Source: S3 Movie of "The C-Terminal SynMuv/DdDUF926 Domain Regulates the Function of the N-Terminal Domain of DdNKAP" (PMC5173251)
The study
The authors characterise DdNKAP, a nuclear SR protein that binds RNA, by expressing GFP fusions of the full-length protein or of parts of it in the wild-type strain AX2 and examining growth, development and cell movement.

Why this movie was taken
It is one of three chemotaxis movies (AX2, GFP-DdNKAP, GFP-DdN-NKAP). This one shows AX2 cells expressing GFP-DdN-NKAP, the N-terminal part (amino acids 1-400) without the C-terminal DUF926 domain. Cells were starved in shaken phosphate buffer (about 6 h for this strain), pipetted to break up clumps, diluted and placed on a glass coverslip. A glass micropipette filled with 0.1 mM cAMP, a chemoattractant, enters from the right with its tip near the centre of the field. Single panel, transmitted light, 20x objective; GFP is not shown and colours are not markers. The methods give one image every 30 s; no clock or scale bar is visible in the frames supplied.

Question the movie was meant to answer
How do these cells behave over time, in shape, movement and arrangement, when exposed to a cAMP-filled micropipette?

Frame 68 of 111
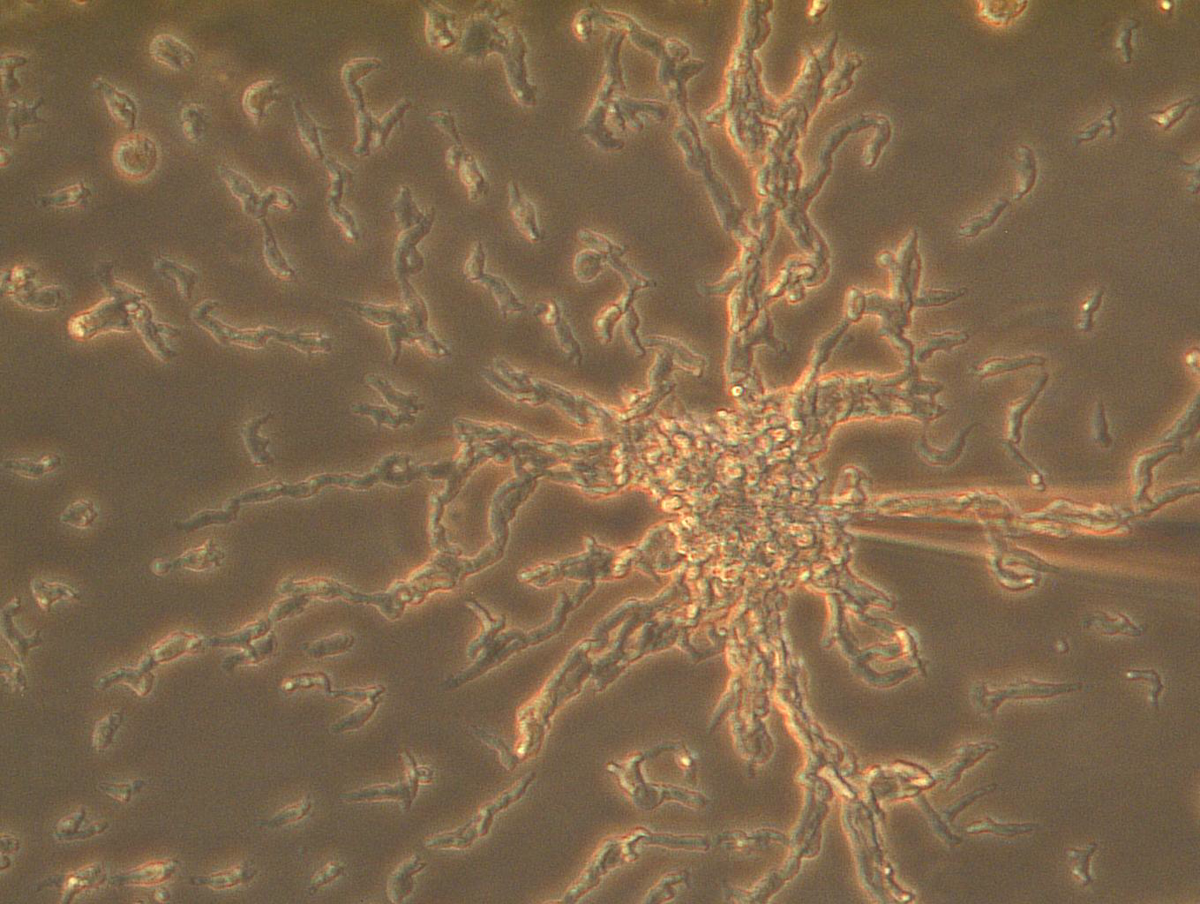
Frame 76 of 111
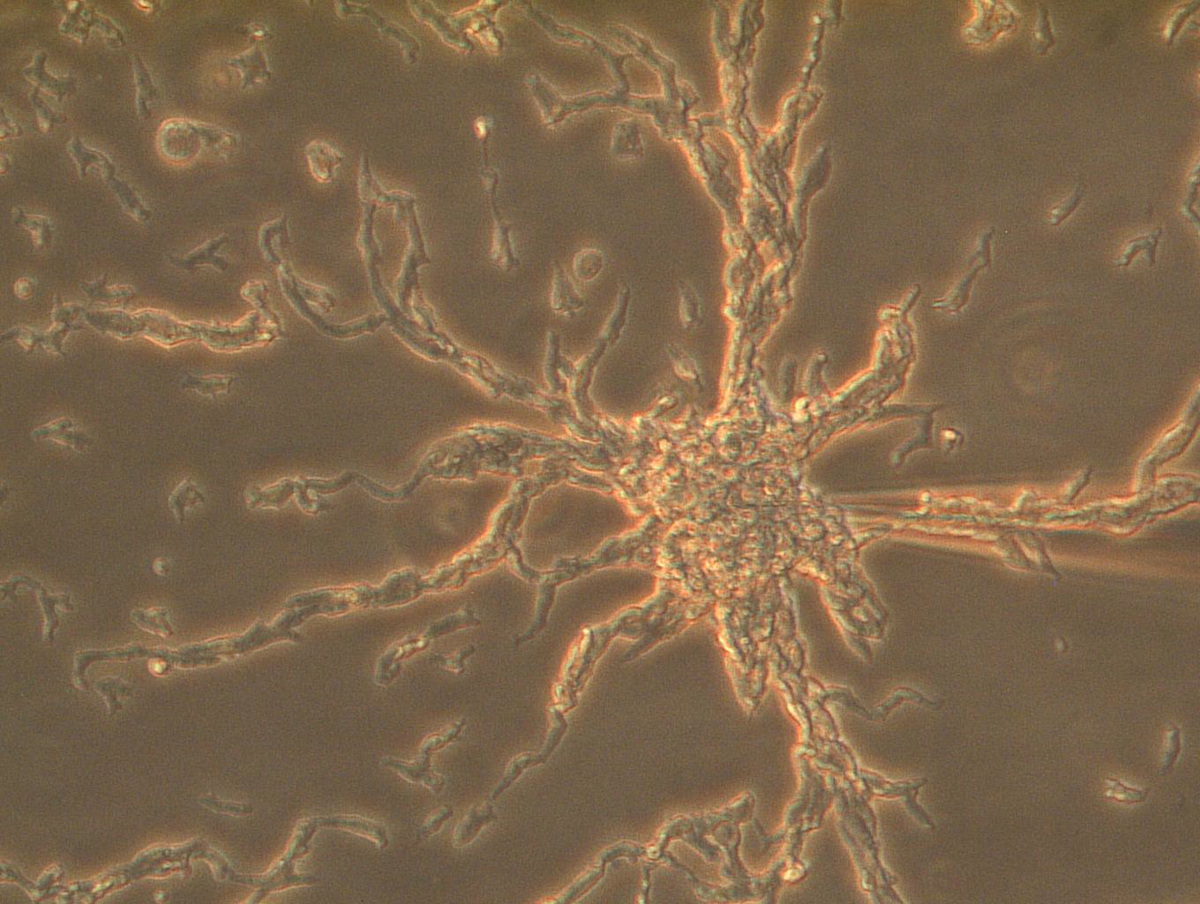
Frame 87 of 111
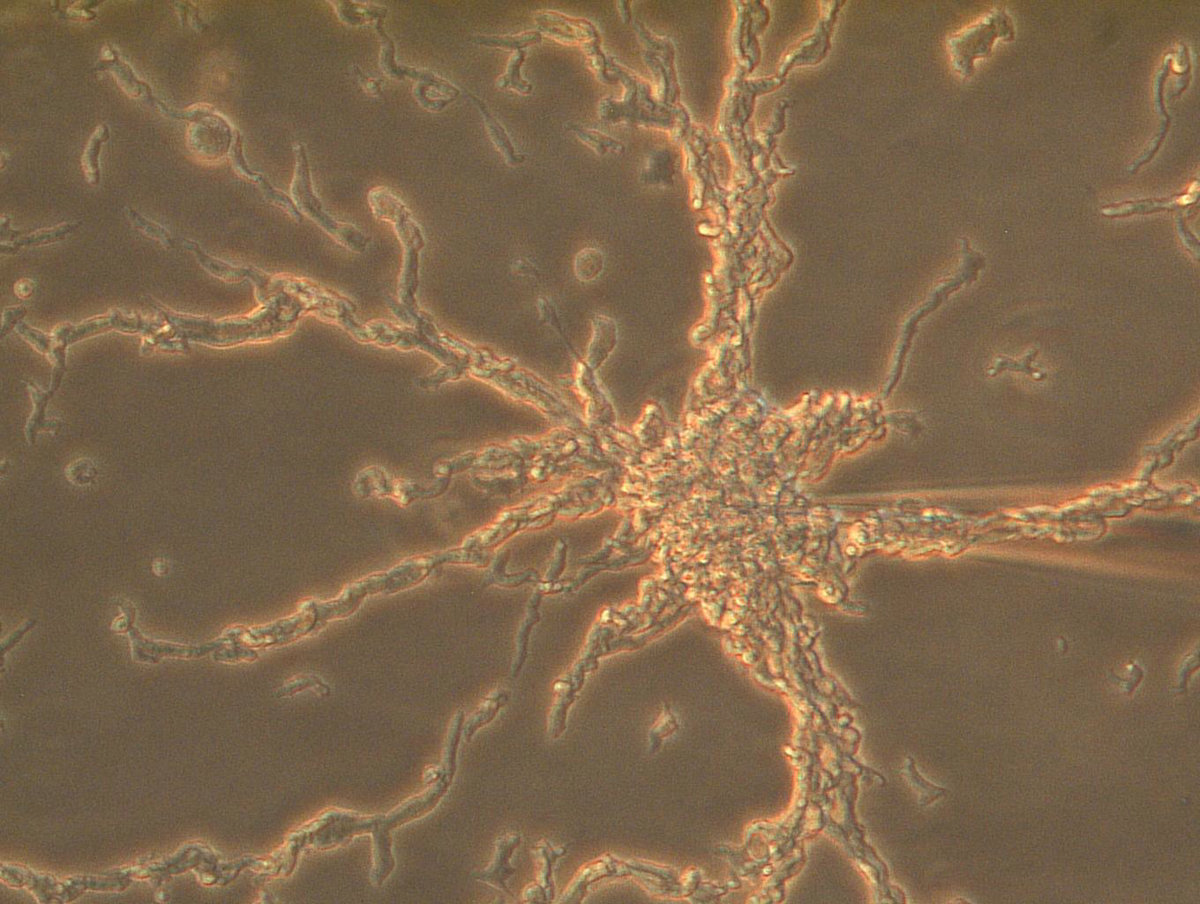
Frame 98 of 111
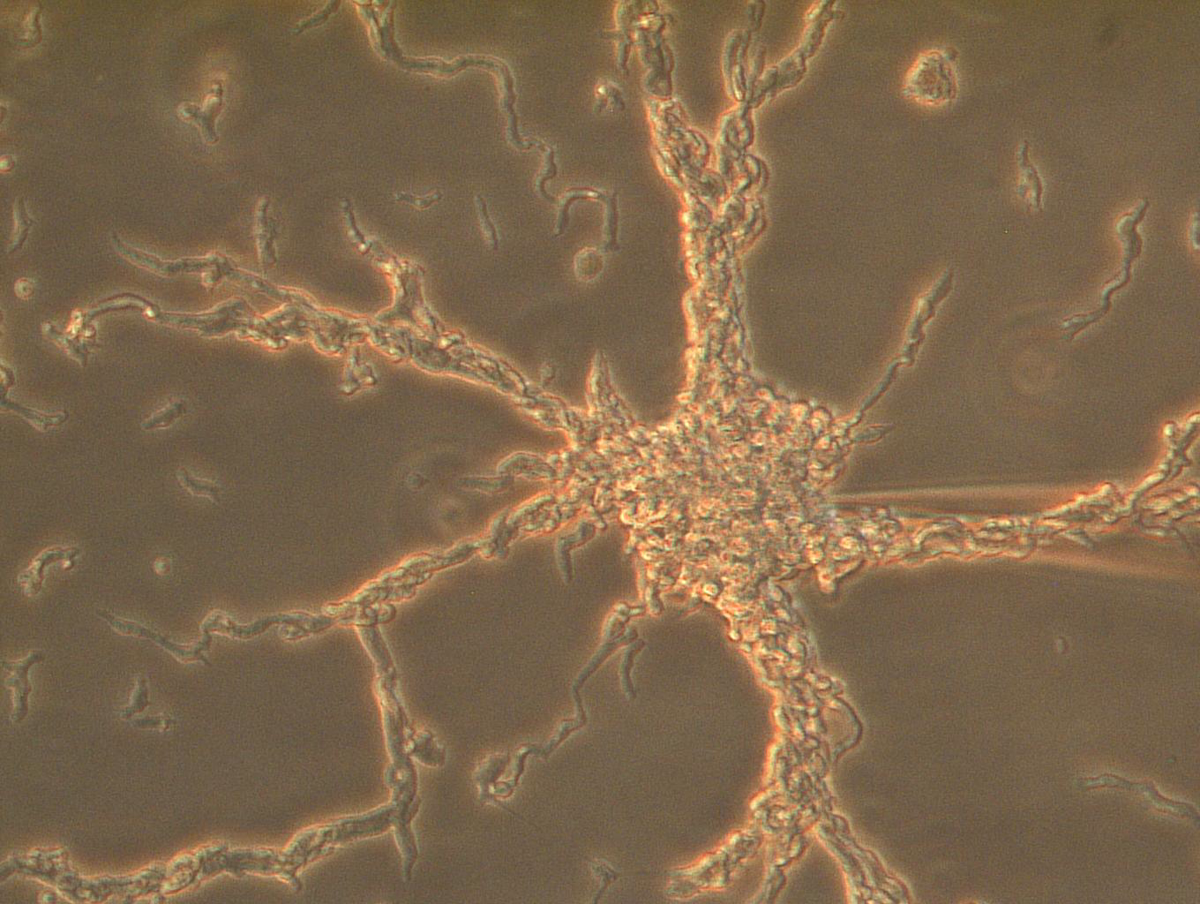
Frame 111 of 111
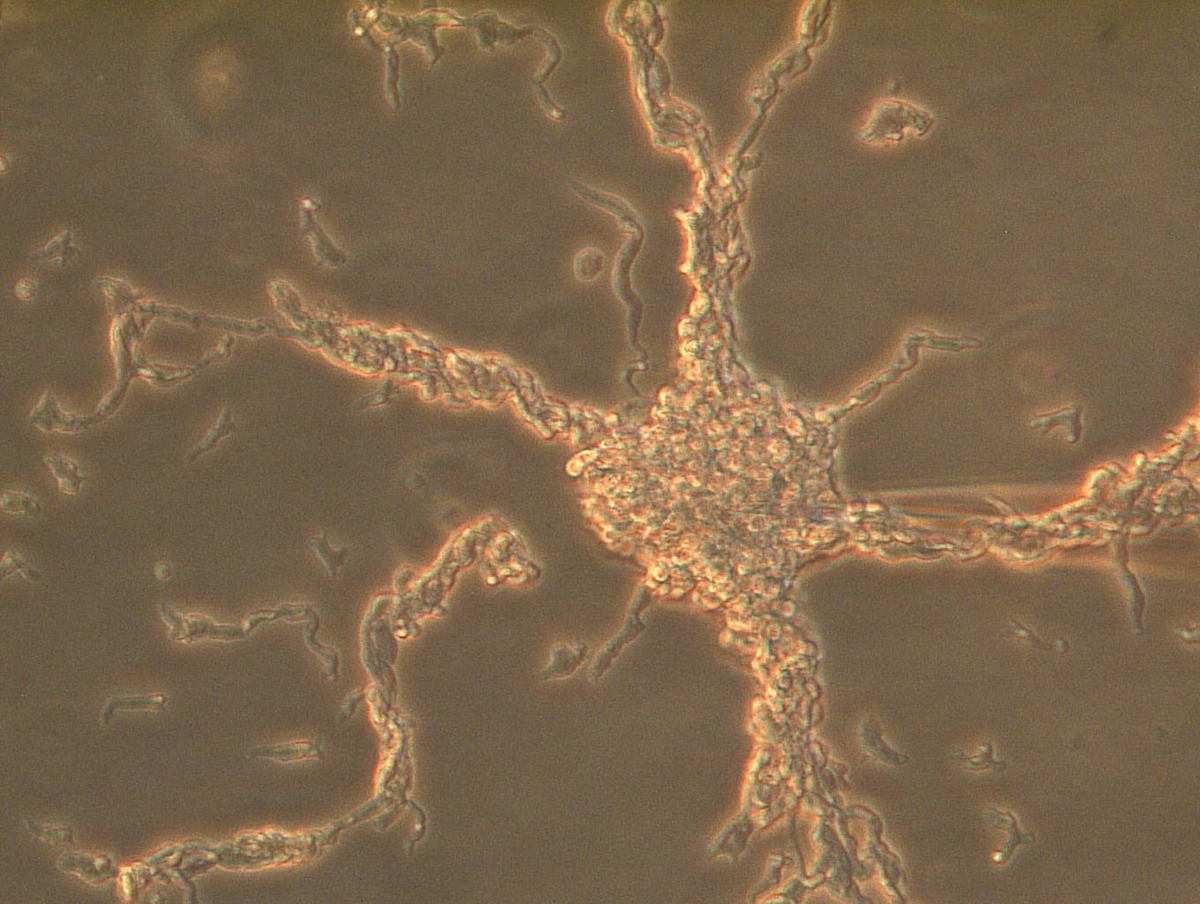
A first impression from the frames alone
A severed stream front balls up and bends away within about a cell length or two of the mound. Seen: the stream reaches the mound by a thin neck at frame 107, with bright rounded material at the mound's corner. By frame 111 a gap is open and the severed front is a blunt lobe turned along the mound rather than into it. The distance is small compared with gaps that followers closed earlier. Established: the pipette and the mound's cells should both be attractive at this range. Inference: the lobe may have become a local cAMP centre, its cells may be adapted to a high steady cAMP level, or adhesive recoil may have rounded it up.

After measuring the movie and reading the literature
A cell stream snaps and curls beside mound
A stream of slime-mould amoebae feeding a mound at a cAMP pipette thins to a thread and snaps, and its loose front stalls about one cell length away and curls into a blunt knot in the last minute or two of the recording.

Not testable here: why the front turns, and whether it would have rejoined. There is no cAMP reporter and the movie ends 3-4 frames after the break.

Starved amoebae expressing the N-terminal part of DdNKAP build a mound at a cAMP pipette, fed by streams. In one of them, at the end, the connection fails. This is real: a single thread in frame 107, a faint strand in 108, nothing in 109. The gap grows through 8, 40, 51 and 53 px, about one cell length (53 px, n=66). Debris stays put.

The loose front neither advances nor springs back. It drifts 14 px sideways, rounds up, and by 111 points roughly 40 degrees off the mound's centre. The mound's corner, where the stream was attached, withdraws by 30-50 px, but the flank beside it does not, so the mound as a whole is not shown to shrink. I first thought cells piled up behind the neck; measuring the whole arm shows no gain before the break and 15% after it, so I withdraw that.

Is the behaviour unusual? Probably not. In 2 of 2 breaks of this stream after joining, the front turned sideways and balled; the one that could be followed rejoined after eight unjoined frames. One small cluster stayed curled for about ten frames near large streams before merging. In the full-length DdNKAP movie an unsevered front ran past the mound, then turned in and joined. AX2 has too few streams to be a control, so nothing can be said about the construct. Nor is the gap clearly smaller than earlier ones.

My explanation is ordinary stream breakage, with neighbours briefly outweighing the mound. Recoil alone fits less well, since hooking takes several frames; adaptation fits less well because another stream keeps moving inward, though that measurement is noisy.

The text does not mention breaks and Fig 8A stops at 40 min. Yet Fig 7E shows this strain's streams beaded at 8 h and in separate clumps at 10 h, unlike AX2 at the same hour; as this strain develops early, that may be stage rather than genotype. Elsewhere, wild-type streams in an imposed cAMP gradient are reported unstable toward swirling clumps, with local secretion overcoming the external signal in the model, and wild-type streams break at 10 h, under control of counting factor, adhesion and relay. What is left is a close-up of one break: modest interest.

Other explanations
(a) A stall of no lasting consequence, the front rejoining within minutes: about 50% likely and compatible with the best reading. For: this stream rejoined at 93, 1 of 1; S2's front ran sideways in 78-80, turned in 81-82, came to about 11 px at 83 and was connected by 87. Cannot be tested: the movie ends.
(b) Passive elastic or adhesive recoil only: about 15%. For: thin thread, rounding, area gain after the break. Against: the tip stays at x 542-551, and hooking develops over several frames.
(c) Adaptation or saturation by high cAMP near the pipette: about 10%. Against: the upper-left stream still moves toward the mound at 1.7-5.2 px/frame in 104-110 (noisy block matching).
(d) The lobe turning toward the lower stub stream or stray cells: about 12%. In 111 its axis points that way; no contact seen.
(e) Artefact (drift, focus, repeated frame, hidden bridge): below 3%.

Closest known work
Nearest: PMC3642071 (opened at passages): wild-type Dictyostelium in an external linear cAMP gradient form streams unstable toward swirling clumps, and strong local secretion overcomes the imposed signal. Same: stream cells leaving an imposed gradient for a local cluster. Differs: no pipette mound and, in the passages read, no snapped neck at an attachment.
PMC5173251 (source, opened): Fig 7E shows stream fragmentation in this strain; same outcome, no time course.
PMC6592521 (opened at passages): wild-type streams begin to break at 10 h; tert knockout streams fragment with multiple cAMP centres; a population view on agar.
PMC3341216 (opened at passages): counting factor, adhesion and relay control stream breaking.
PMC7213982 (abstract only): contact following of locomotion. PMC2504339 could not be opened.
Left as new: only a frame-by-frame close-up of one break at the mound neck.

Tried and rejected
Piling-up before the break: a fixed box gave 2576 to 4433 px, but the whole-arm area was flat, so withdrawn. General mound compaction: core area noisy; rays at 165 and 195 degrees lengthened (123 to 152 and 57 to 86 px, 102-111) and the flank did not retreat, so narrowed to the corner. Flow reversal or a shared slowing at the break: distal-arm medians -0.6 to 1.9 px/frame, no common slowing; too noisy to conclude. The S2 gap series jumps where streams join the mound mask; only visually checked frames used. AX2 as a control: rejected, too few streams. Neck width in a check is contaminated by a stub and unused. A check returned nothing and was rerun as 41.

